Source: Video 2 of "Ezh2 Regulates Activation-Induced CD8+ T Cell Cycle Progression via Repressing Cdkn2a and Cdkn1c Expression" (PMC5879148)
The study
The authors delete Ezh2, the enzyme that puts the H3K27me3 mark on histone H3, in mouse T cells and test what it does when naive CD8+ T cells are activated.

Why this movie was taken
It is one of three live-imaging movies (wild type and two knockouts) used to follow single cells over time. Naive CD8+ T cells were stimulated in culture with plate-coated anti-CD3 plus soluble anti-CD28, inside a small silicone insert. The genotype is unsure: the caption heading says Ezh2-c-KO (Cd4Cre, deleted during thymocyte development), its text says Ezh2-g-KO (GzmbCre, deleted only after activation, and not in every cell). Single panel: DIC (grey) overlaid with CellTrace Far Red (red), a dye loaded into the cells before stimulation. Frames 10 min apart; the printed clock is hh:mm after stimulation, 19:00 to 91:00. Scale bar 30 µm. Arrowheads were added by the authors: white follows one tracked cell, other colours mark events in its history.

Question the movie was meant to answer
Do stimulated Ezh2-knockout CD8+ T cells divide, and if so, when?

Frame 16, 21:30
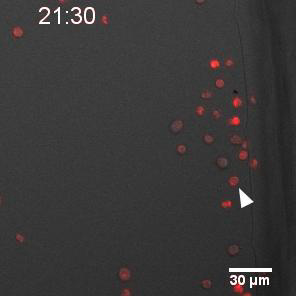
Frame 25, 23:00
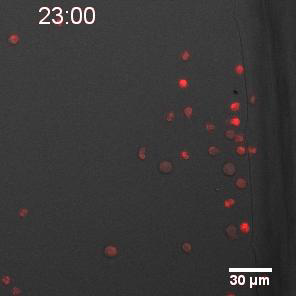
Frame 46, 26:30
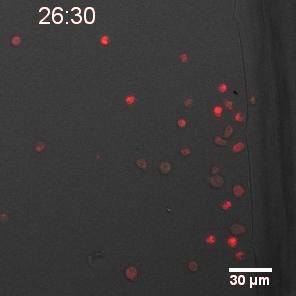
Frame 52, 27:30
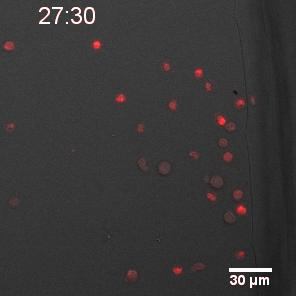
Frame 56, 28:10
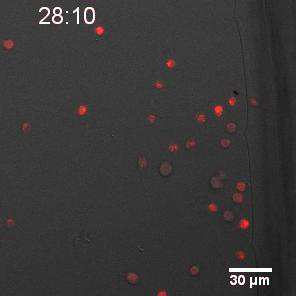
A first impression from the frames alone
The earliest-growing blast never divides and dies after more than 35 hours at large size. Seen: a pale cell, already among the largest at 21:00-23:00, reaches about 11-12 µm by 40:50. It stays single and crawls toward the wall, is surrounded by small vesicles by 60:00, and is a stationary faint ring by 62:10. The tracked cell was smaller and richer in dye at the start, yet it is the one that divides. Inference: blast growth and cell-cycle commitment are uncoupled here. The best early grower may hit a G1/S or G2 block, or may be a pre-stressed cell with a different history. Derepressed Cdkn2a after Ezh2 loss is one candidate mechanism, but it is not visible.

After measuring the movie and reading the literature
Early-enlarging T cells can die without dividing
In one movie of activated Ezh2-deleted CD8 T cells, 2 of 4 early-enlarged cells stayed single and died (about 36 h and 59 h; the other 2 were lost from view), while 2 cells that grew later divided; because an enlarged normal cell in the control movie also died undivided, the event is not special to the knockout.

What cannot be shown comes first. The movies have no cell-cycle, caspase or gene reporter, and the wild-type and g-KO films last 15 and 19 h, so the cause and any genotype difference in this fate are untested. A wild-type blast also dies undivided at about 33:30, after being followed from 24:34 with out-of-focus spells, which speaks against an Ezh2-specific event.

When a naive T cell is stimulated it swells into a blast and then divides. The first reader saw a conspicuous early blast (A) that never divided and died. That is correct for this one cell: every frame from 23:00 to its remnant at 62:40 was checked and no division was seen. It stays about 9 um or more across for most of 30 h, then turns ragged, sheds vesicles and shrinks at 59:20-59:30. One frame at 46:50 is ambiguous with a small neighbour, but two cells of clearly different size persist on both sides.

It was not the earliest. Cell B was already large at 19:20-19:30 and died the same way at 36:10. In all, 2 of 4 early large cells died undivided; the other 2 were lost, undivided until then. Of 3 late growers followed, 2 divided (about 64 h and 69 h, 11-14 h after becoming large) and 1 died at about 74 h. The size contrast is weak except for A: at 20-23 h medians were A 7.7, B 7.0, tracked cell 6.3 and neighbour 5.6 um, with a 0.7-um step, and the tracked cell ties with B at 21:00. So early size did not secure division here, but a link from early size to death is not established.

The paper's Fig. 8A identifies the movie as the Cd4Cre knockout, with deletion in 38 of 38 genotyped cells, so mosaicism is unlikely. Its population data show more G0/G1, more apoptosis and raised Cdkn genes; that fits slow S-phase entry with death intervening, as inference only. Its g-KO cells show no extra apoptosis.

Fig. 8B-C plot only cells that divided, and no passage read records undivided blast deaths. The nearest opened study found that growing B cells lose protection from death without cRel. What remains new is two followed examples in Ezh2-deleted CD8 T cells, and the caution that division-time averages leave out enlarged cells that died first. It is a modest case of a known kind.

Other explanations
(a) Pre-stressed or pre-activated founder: pale and large already at about 20 h. Dye per pixel times disc area gives A about 61% of T and 120% of N (arithmetic); this neither proves nor excludes one division before filming. Cells were over 95% naive. About 0.15. (b) G2 or failed mitosis: A reached 11.9 um just before death, but no prolonged rounding was seen and no DNA marker exists. About 0.1. (c) Phototoxicity or poor culture of sparse cells at the insert wall: would explain deaths in all 3 movies; laser 0.02%; no unimaged control. Fig. S5 shows cells crowding at insert corners and walls, and its legend claims edge effects did not affect quantification; death is not addressed there. About 0.15, may add to any other. (d) Identity swap: under 0.05 for A after frame-by-frame check. (e) Mosaic deletion: unlikely; Fig. 8A matches this movie to c-KO, 38 of 38 genotyped cells deleted, though not these cells. The rivals overlap, so the figures need not sum to one.

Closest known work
Nearest: PMC4358656 (opened passages), B-cell time-lapse with size trajectories: wild-type growing cells are mostly protected from death; without cRel growing cells die at rates like non-growers. Same: growth no longer ensures division. Different: B cells, cRel, CpG. Left as new here: two followed examples of it in Ezh2-deleted CD8 T cells, and one in wild type. PMC5879148 (source, opened): same cells, population G0/G1 rise and apoptosis; no size-to-fate record found. PMC4673432 (opened passages): CD4 T cells, 41% die in the first 24 h, sporadic death later at all stages; no cell size in those passages. PMC8683156 (opened passages): EZH2 inhibitor raises BIM and lowers CD8 effector survival; no imaging in those passages. PMC6303346 (opened passages): Ezh2 loss raises p19Arf and apoptosis in TFH cells, rescued by Arf deletion; CD4 cells, and activation and early division were not perturbed. PMC12956598 (listing only): arrested CD8 T cells still differentiate. PMC6139340, PMC6426761, PMC4346633, PMC3880260 (listings only).

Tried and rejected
Whole-field segmentation overestimated diameters and merged clusters; rim fits at hand-read positions replaced it, with failed fits discarded. No duplicated frames, but a discontinuity between frames 2 and 3, so identity across 19:10-19:20 was not used. Tested whether the dying cell is D, not A: distinct, A continuous. Tested for a missed division of A by viewing every frame: none. Mosaic deletion set aside. Death rates across genotypes not compared: unequal length, density and start, and most WT fates unresolved. First draft said A-D lead the size ranking; narrowed because T ties B and C at 21:00.

